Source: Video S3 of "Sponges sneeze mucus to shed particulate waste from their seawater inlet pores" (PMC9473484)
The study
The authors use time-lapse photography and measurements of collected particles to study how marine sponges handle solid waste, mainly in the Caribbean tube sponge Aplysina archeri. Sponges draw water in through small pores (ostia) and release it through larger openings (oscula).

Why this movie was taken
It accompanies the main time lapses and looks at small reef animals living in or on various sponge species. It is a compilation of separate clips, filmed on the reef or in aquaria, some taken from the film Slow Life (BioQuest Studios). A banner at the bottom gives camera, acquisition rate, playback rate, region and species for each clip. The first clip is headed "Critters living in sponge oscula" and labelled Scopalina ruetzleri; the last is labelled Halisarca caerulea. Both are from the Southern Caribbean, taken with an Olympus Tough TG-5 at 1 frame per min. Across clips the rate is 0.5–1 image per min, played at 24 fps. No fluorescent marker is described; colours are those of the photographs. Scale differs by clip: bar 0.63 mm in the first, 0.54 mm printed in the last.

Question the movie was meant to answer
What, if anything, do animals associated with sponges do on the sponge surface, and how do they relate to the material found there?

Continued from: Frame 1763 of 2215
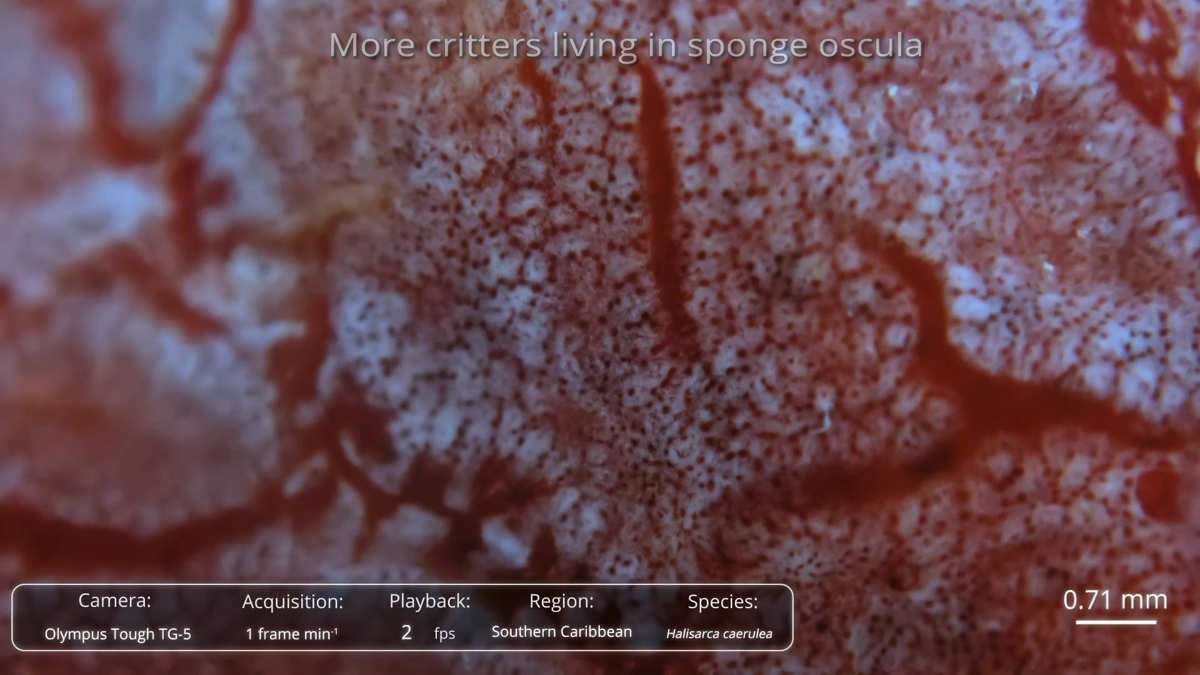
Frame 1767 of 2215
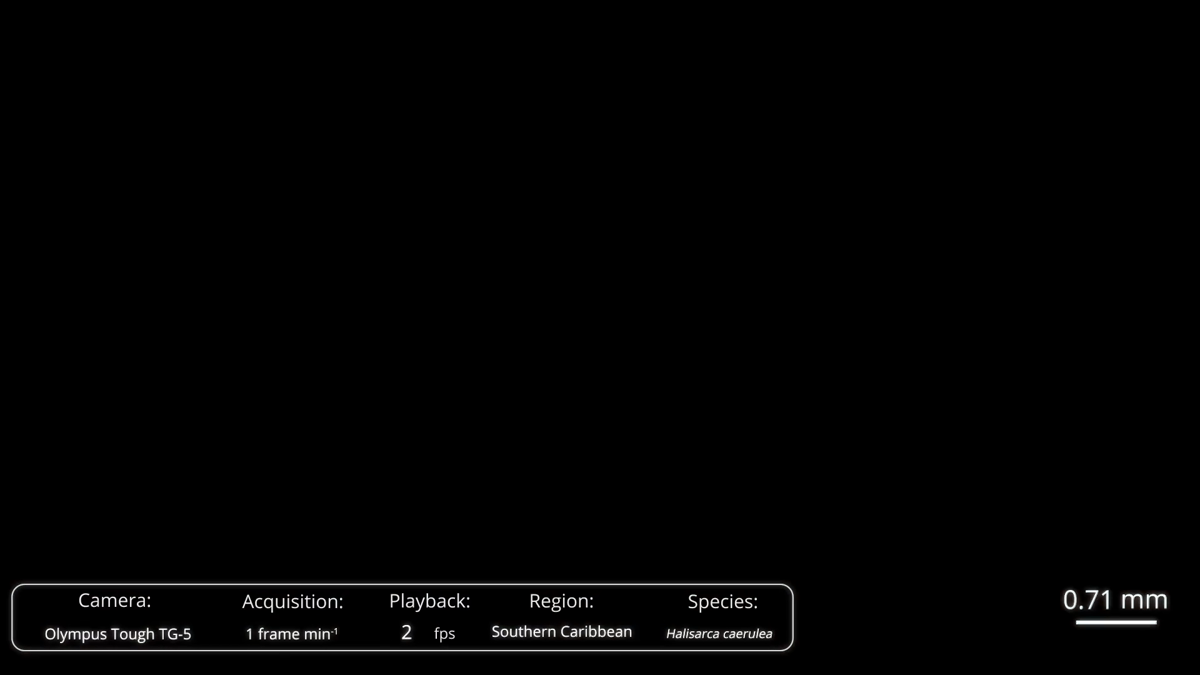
*Monanchora* shows no new response before its clip ends. In the last visible view, the branching bands, the open spots of the central field, the pale fleck and the round dark opening left by the tube all keep their size and place while the picture dims evenly. The darkness at 1767 is therefore an editing fade, not closure or a colour change in the tissue. With each photo held for several frames, this interval probably falls within a single photograph, so it cannot test for contraction or pumping.

The clip leaves an hour-long local reshaping of the outflow surface, with no general closure, and slender bodies that repeatedly came out of two openings and were gone within minutes. The authors' heading places animals inside oscula, which favours residents that extend and withdraw, but the frames do not fully separate this from flexing chimneys. No animal was caught taking surface material. The flecks at the band tip vanished as a tube that lay near them withdrew, which suggests but does not show sweeping. *Halisarca* tissue is not yet visible.

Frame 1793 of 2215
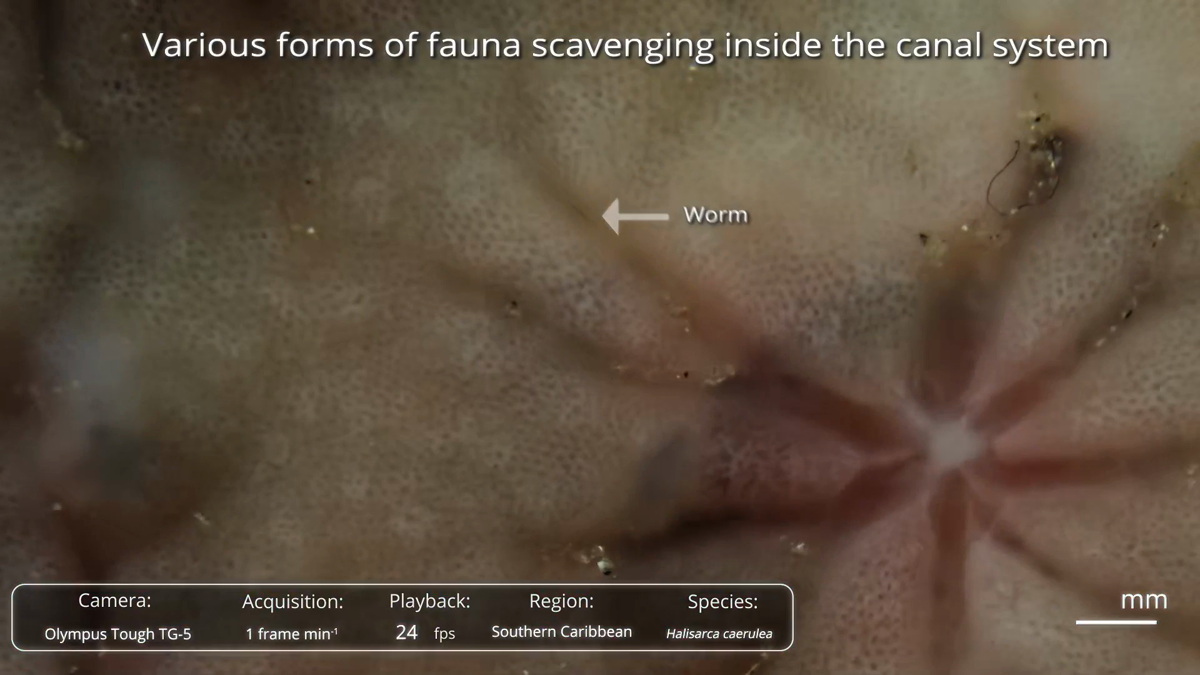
*Halisarca caerulea* now shows a star of dark branches converging on one pale centre, the layout expected of exhalant canals draining to a shared osculum. Fine dark pores, probably ostia, pepper the skin between them. The centre shows no dark aperture, so its oscular membrane may be closed, or merely translucent and out of focus. By analogy, this layout supports reading *Monanchora*'s bands as outflow canals.

The label places a worm at one converging canal, but I cannot yet separate its body from the canal. The heading says fauna scavenge inside the canals; no feeding is visible yet. In other work, *Halisarca caerulea* sheds many choanocytes (PMC4188633), so its outflow could carry edible detritus. Here, pale grains and a looped filament lie along or beside several canals, and could be sponge waste or settled sediment.

The grains and canals hold their places in the few visible minutes. The pores become clearer, but the picture is still fading in, so I cannot yet tell whether they are opening.

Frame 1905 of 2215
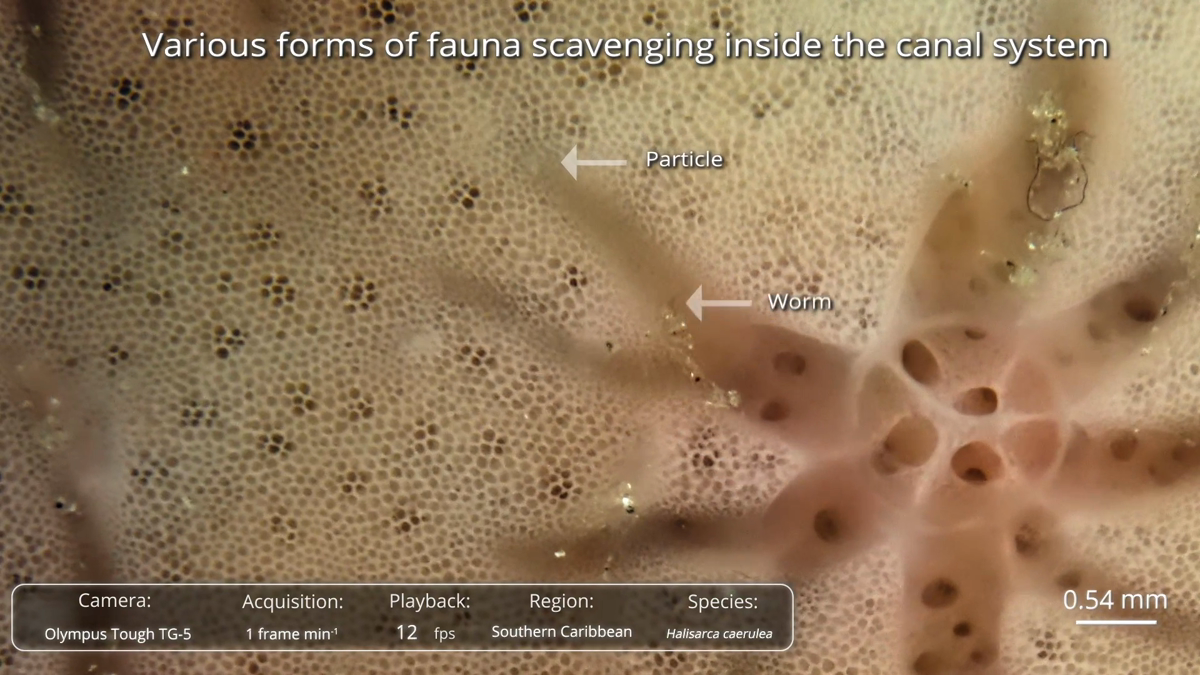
*Halisarca* expands and opens its outflow system, so it was probably contracted at 1793. Most canals swell within about 20 minutes, one from about 0.25 to 0.65 mm wide. The pale centre spreads over the next 20 or so into thin membranes and struts around several openings. Relaxing pinacocytes and returning water pressure probably drive this. Through the now translucent roofs, round holes about 0.2 mm wide are probably deeper exhalant canals emptying into the surface canals. The skin becomes a regular mesh with clusters of dark pores, probably ostia above inhalant cavities.

The worm is visible from about 1797 as a thin, dark, flexible thread some 0.2-0.3 mm long. It glides down one canal to the base of the osculum by about 1821, reaches the neighbouring canals by 1841, crosses the porous skin between canals at 1865-1885, passes surface grains, and by 1905 is in the canal whose outer end holds a labelled particle about 1.3 mm away. This fits a resident searching. Because its body stays distinct over ostia-bearing skin as well as canals, it is not confined to the outflow; it may crawl on the outer surface or in spaces just under it. I cannot see feeding.

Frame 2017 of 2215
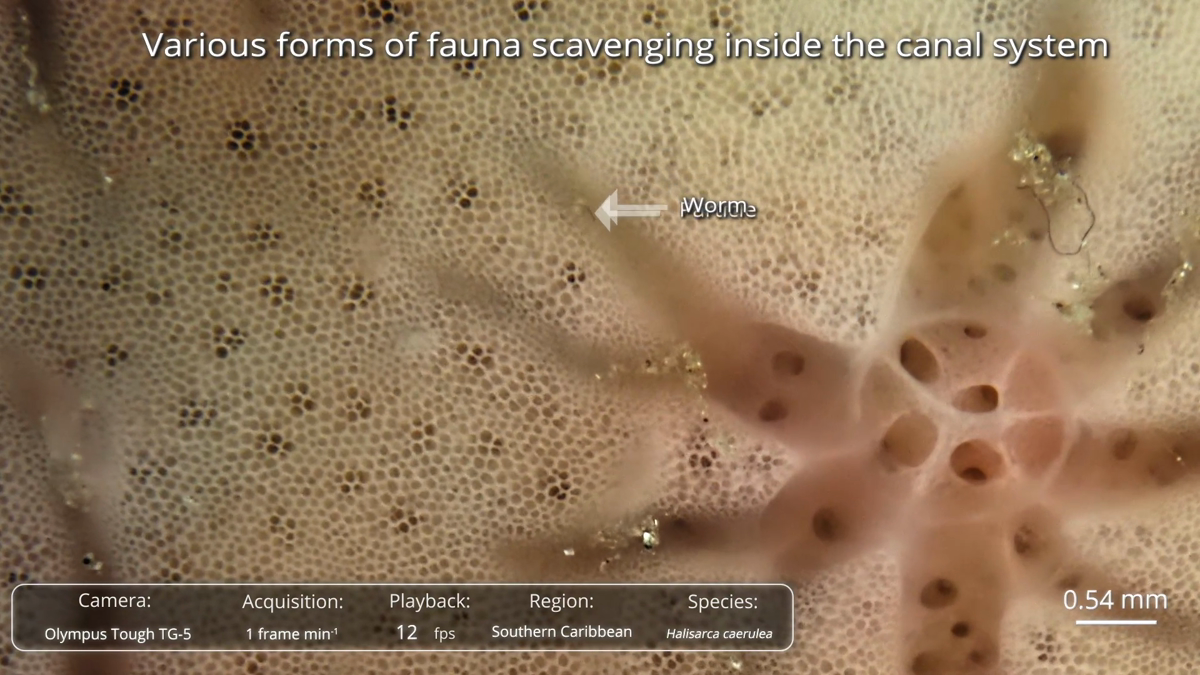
The worm reaches the labelled particle, and the pair then shift toward the osculum, so the case for a scavenger searching *Halisarca*'s outflow canals is stronger. The worm covers most of the distance in about 10 minutes, passes beyond the particle by 1942, turns back and forth within a few tenths of a millimetre of it, and lies across the pale speck at 2013-2017. Its thread-like body shows in the canal at 1933, 1973 and 2013. The particle creeps about 0.4 mm inward over 56 nominal minutes, fastest in the last 10. The worm may be handling it, but the creep began before contact and I cannot resolve feeding.

Surface grains and the filament also travel about 0.2-0.5 mm, over pores and canals that stay fixed to within a few hundredths of a millimetre. The skin is therefore not carrying them by stretching. They do not share one direction: grains near the osculum move along or past the canals, while a bright grain on the outer skin moves about 0.5 mm away from it. A single pull of gravity or a steady current would not do that easily, so surface mucus streams are a better guess, though no mucus is visible.

The sponge itself stays open, with no contraction.

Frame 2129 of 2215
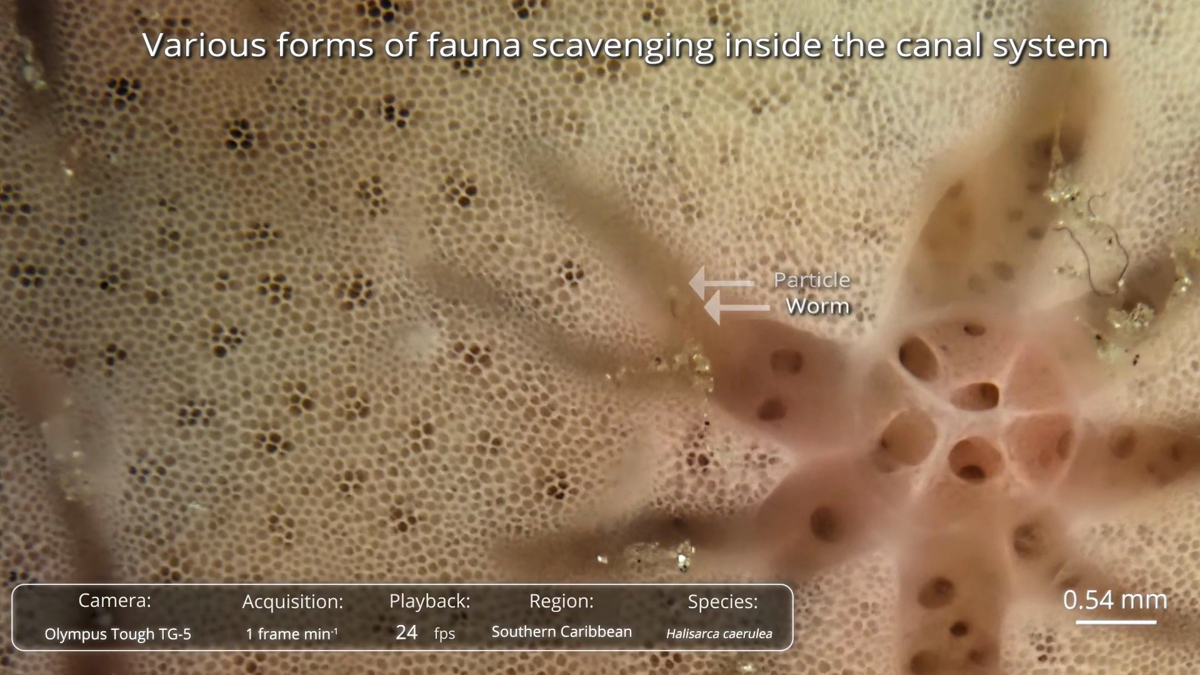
The worm keeps company with the particle as it travels down *Halisarca*'s canal. The particle moves about 0.8 mm toward the osculum in roughly half an hour, then stalls for about an hour where the canal widens. Surface grains move only a few tenths of a millimetre overall and keep creeping during the stall, so the particle does not share their drift and is probably inside the canal, where it also looks paler and more blurred than they do.

Weak flow near the canal wall could move it, or the worm could be pushing or pulling it. The worm is not simply carried along: it trails at 2036, lies ahead of the particle, clearly visible as a curved thread 0.2-0.3 mm long, from 2045 to 2061, and moves back outward by 2092. At 2101 it lies off the canal altogether, over porous skin, yet it is beside the particle again by 2109 and on its inward side at 2117-2129. Leaving and returning suggest an active interest in the particle, as in grazing on detritus, but ingestion is not visible, and the particle label's fading does not show consumption.

The sponge stays open, tolerating its resident without contracting.

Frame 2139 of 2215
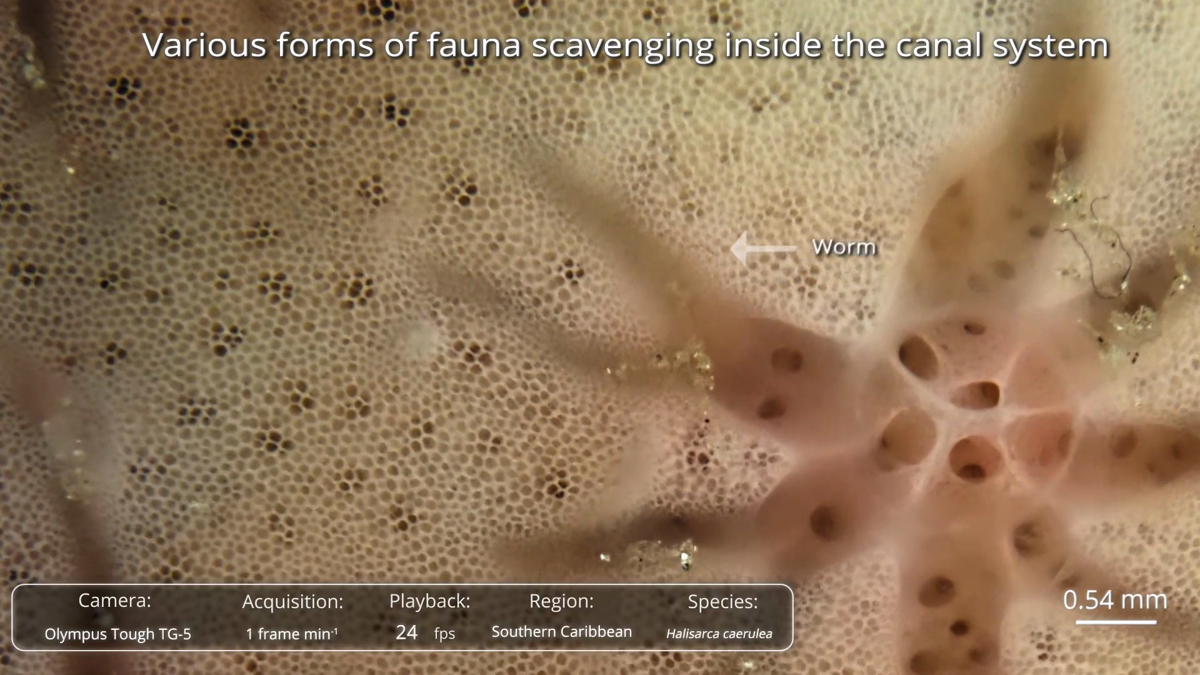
The worm leaves the particle again, while *Halisarca* holds its canals open. At 2132 it shows as a thin, dark, slightly curved body about 0.2 mm long, touching the pale speck labelled as the particle. By 2136-2137 it has moved roughly 0.4 mm away from the osculum and to the side, and its body lies faintly over the porous skin just beyond the canal margin, where it stays at 2139. The move takes only a few minutes, too fast and in the wrong direction for passive outflow, so the worm is probably crawling.

It either came out onto the skin or slipped into a space beneath it. It made a similar excursion at about 2101 and came back, so this departure need not mean that a food patch is finished.

Only the particle's label has vanished; the pale, two-lobed speck itself remains in the canal, so consumption is not shown. Canal openings, ostia and surface grains stay put, so the sponge does not visibly react.

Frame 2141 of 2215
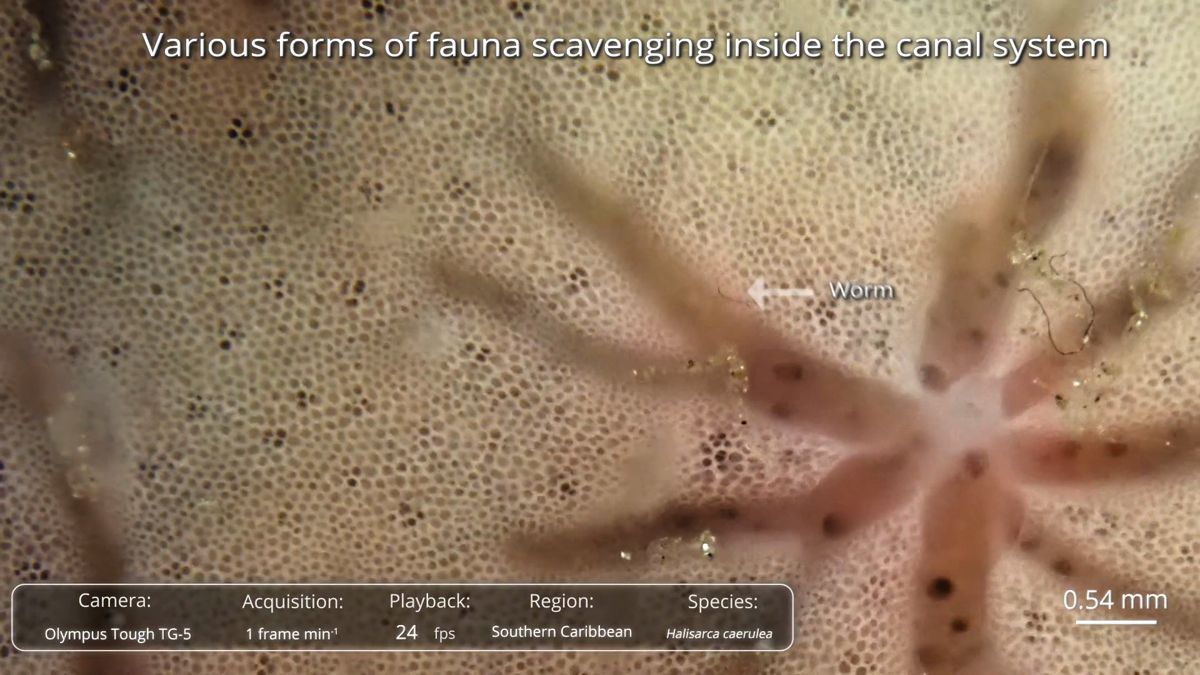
*Halisarca* has switched from an open to a contracted outflow system, its first clear closure since it expanded. The struts and round openings around the osculum are replaced by a featureless pale centre, most canals narrow, and many ostial clusters shrink, though the skin's mesh stays in place. This resembles the state at 1793, so the sponge probably returns to it, with contracting pinacocytes shutting the oscular membranes as water pressure falls.

The change falls within a nominal minute or two, with no intermediate stage. The skin beside the canals and the canal holes are drawn about 0.1 mm toward the osculum, and most surface grains go with them, about 0.15 mm. The cluster bearing the filament shifts farther, nearly 0.5 mm, probably because the swollen canal roof beneath it collapses. Photos could still be missing here, so the speed is nominal.

The worm, again a distinct curved thread, lies at the canal's outer edge over porous skin, a few tenths of a millimetre nearer the osculum than before. Its departure from the particle preceded the closure, but neither need have caused the other.

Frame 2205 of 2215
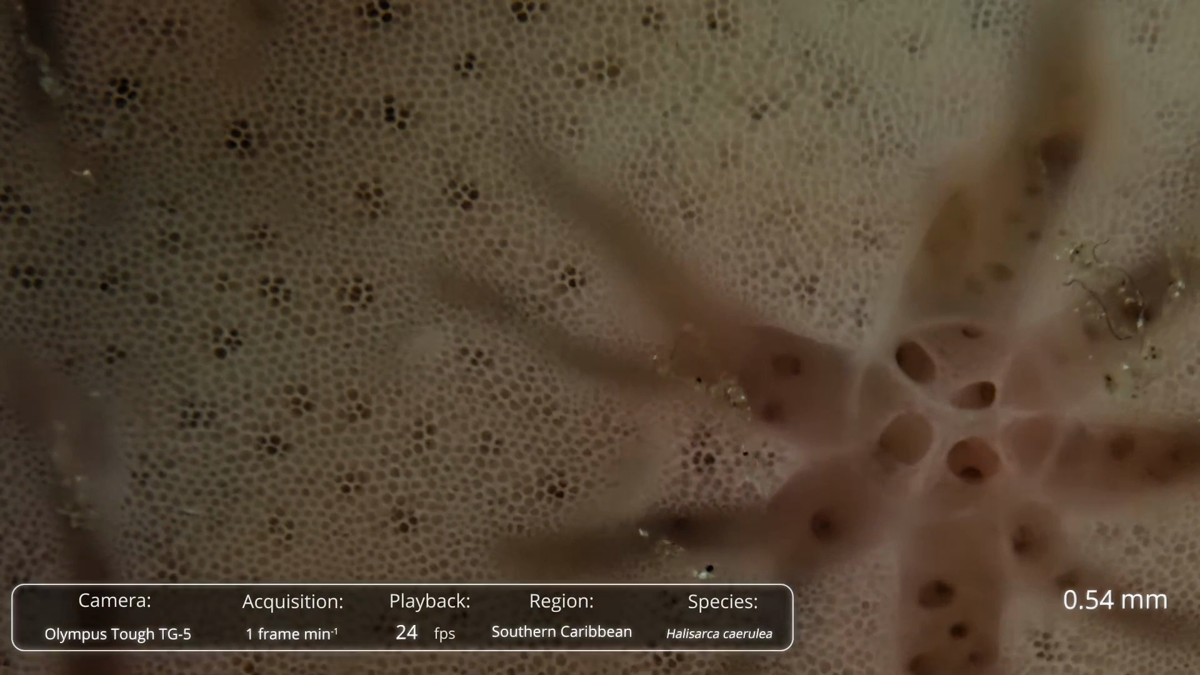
*Halisarca* completes a contraction and then reopens. A small opening briefly reappears in the pale centre at 2145, but by 2152 the canals are narrower, the centre has drawn into a small knot and many ostia have shrunk or vanished. Part of the skin also blurs, probably because contraction changed its height, though lost focus exaggerates the closure. An opening returns by 2162, ostial clusters and canals widen by 2173, and by 2184 the struts frame several round openings again and stay so as the clip fades. Recovery takes about 30 minutes, probably as pinacocytes relax and pumping refills the canals, though flow is not visible.

The worm endures the squeeze and goes back to the particle. Its curved body stays at the canal edge until about 2177, then enters the canal's area, and from 2181 to 2205 it lies beside the same pale, two-lobed speck it had left, with one end against it at 2193 and 2201. Neither contraction nor its own departure ended the association, and the particle was neither flushed out nor visibly consumed. Surface grains drawn in by the contraction partly slide back as the sponge re-expands, but are not cleared. Ingestion remains unseen.

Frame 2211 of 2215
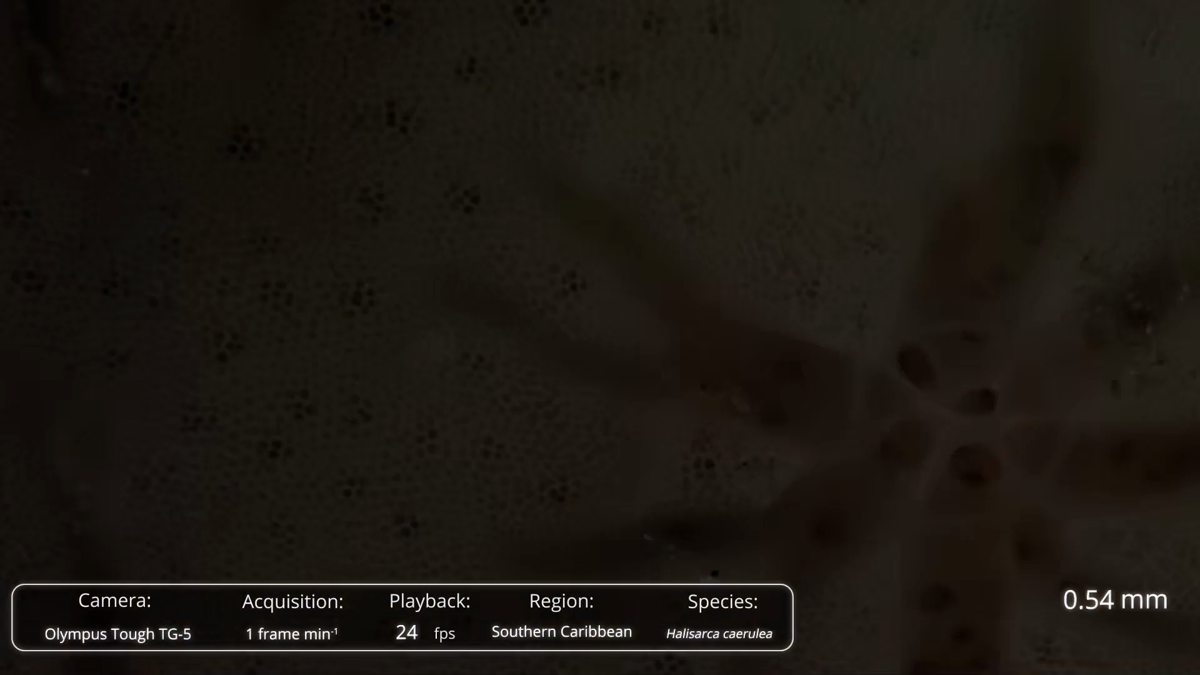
*Halisarca* keeps its outflow system open as the clip ends. The openings between the oscular struts, the canals and the ostial clusters that can still be made out keep the size and place they had at 2205. The darkening is an editing fade, not closure. Over these nominal six minutes the pinacocytes were probably still relaxed, with the canals held open by water pressure, though pumping itself is not visible.

The sponge has now been seen to reopen twice, once after 1793 and once after the closure around 2141-2152. Contraction therefore recurs in this animal, but two episodes cannot show a rhythm or a trigger.

The worm can no longer be made out in the dark. The clip's best evidence for scavenging is that it found one particle after roaming over canals and skin, and came back to it after each excursion, the last time after a whole contraction. That suggests interest in material in the outflow. Whether it ate any is still unknown, and grains on the outer surface were not seen to be taken.

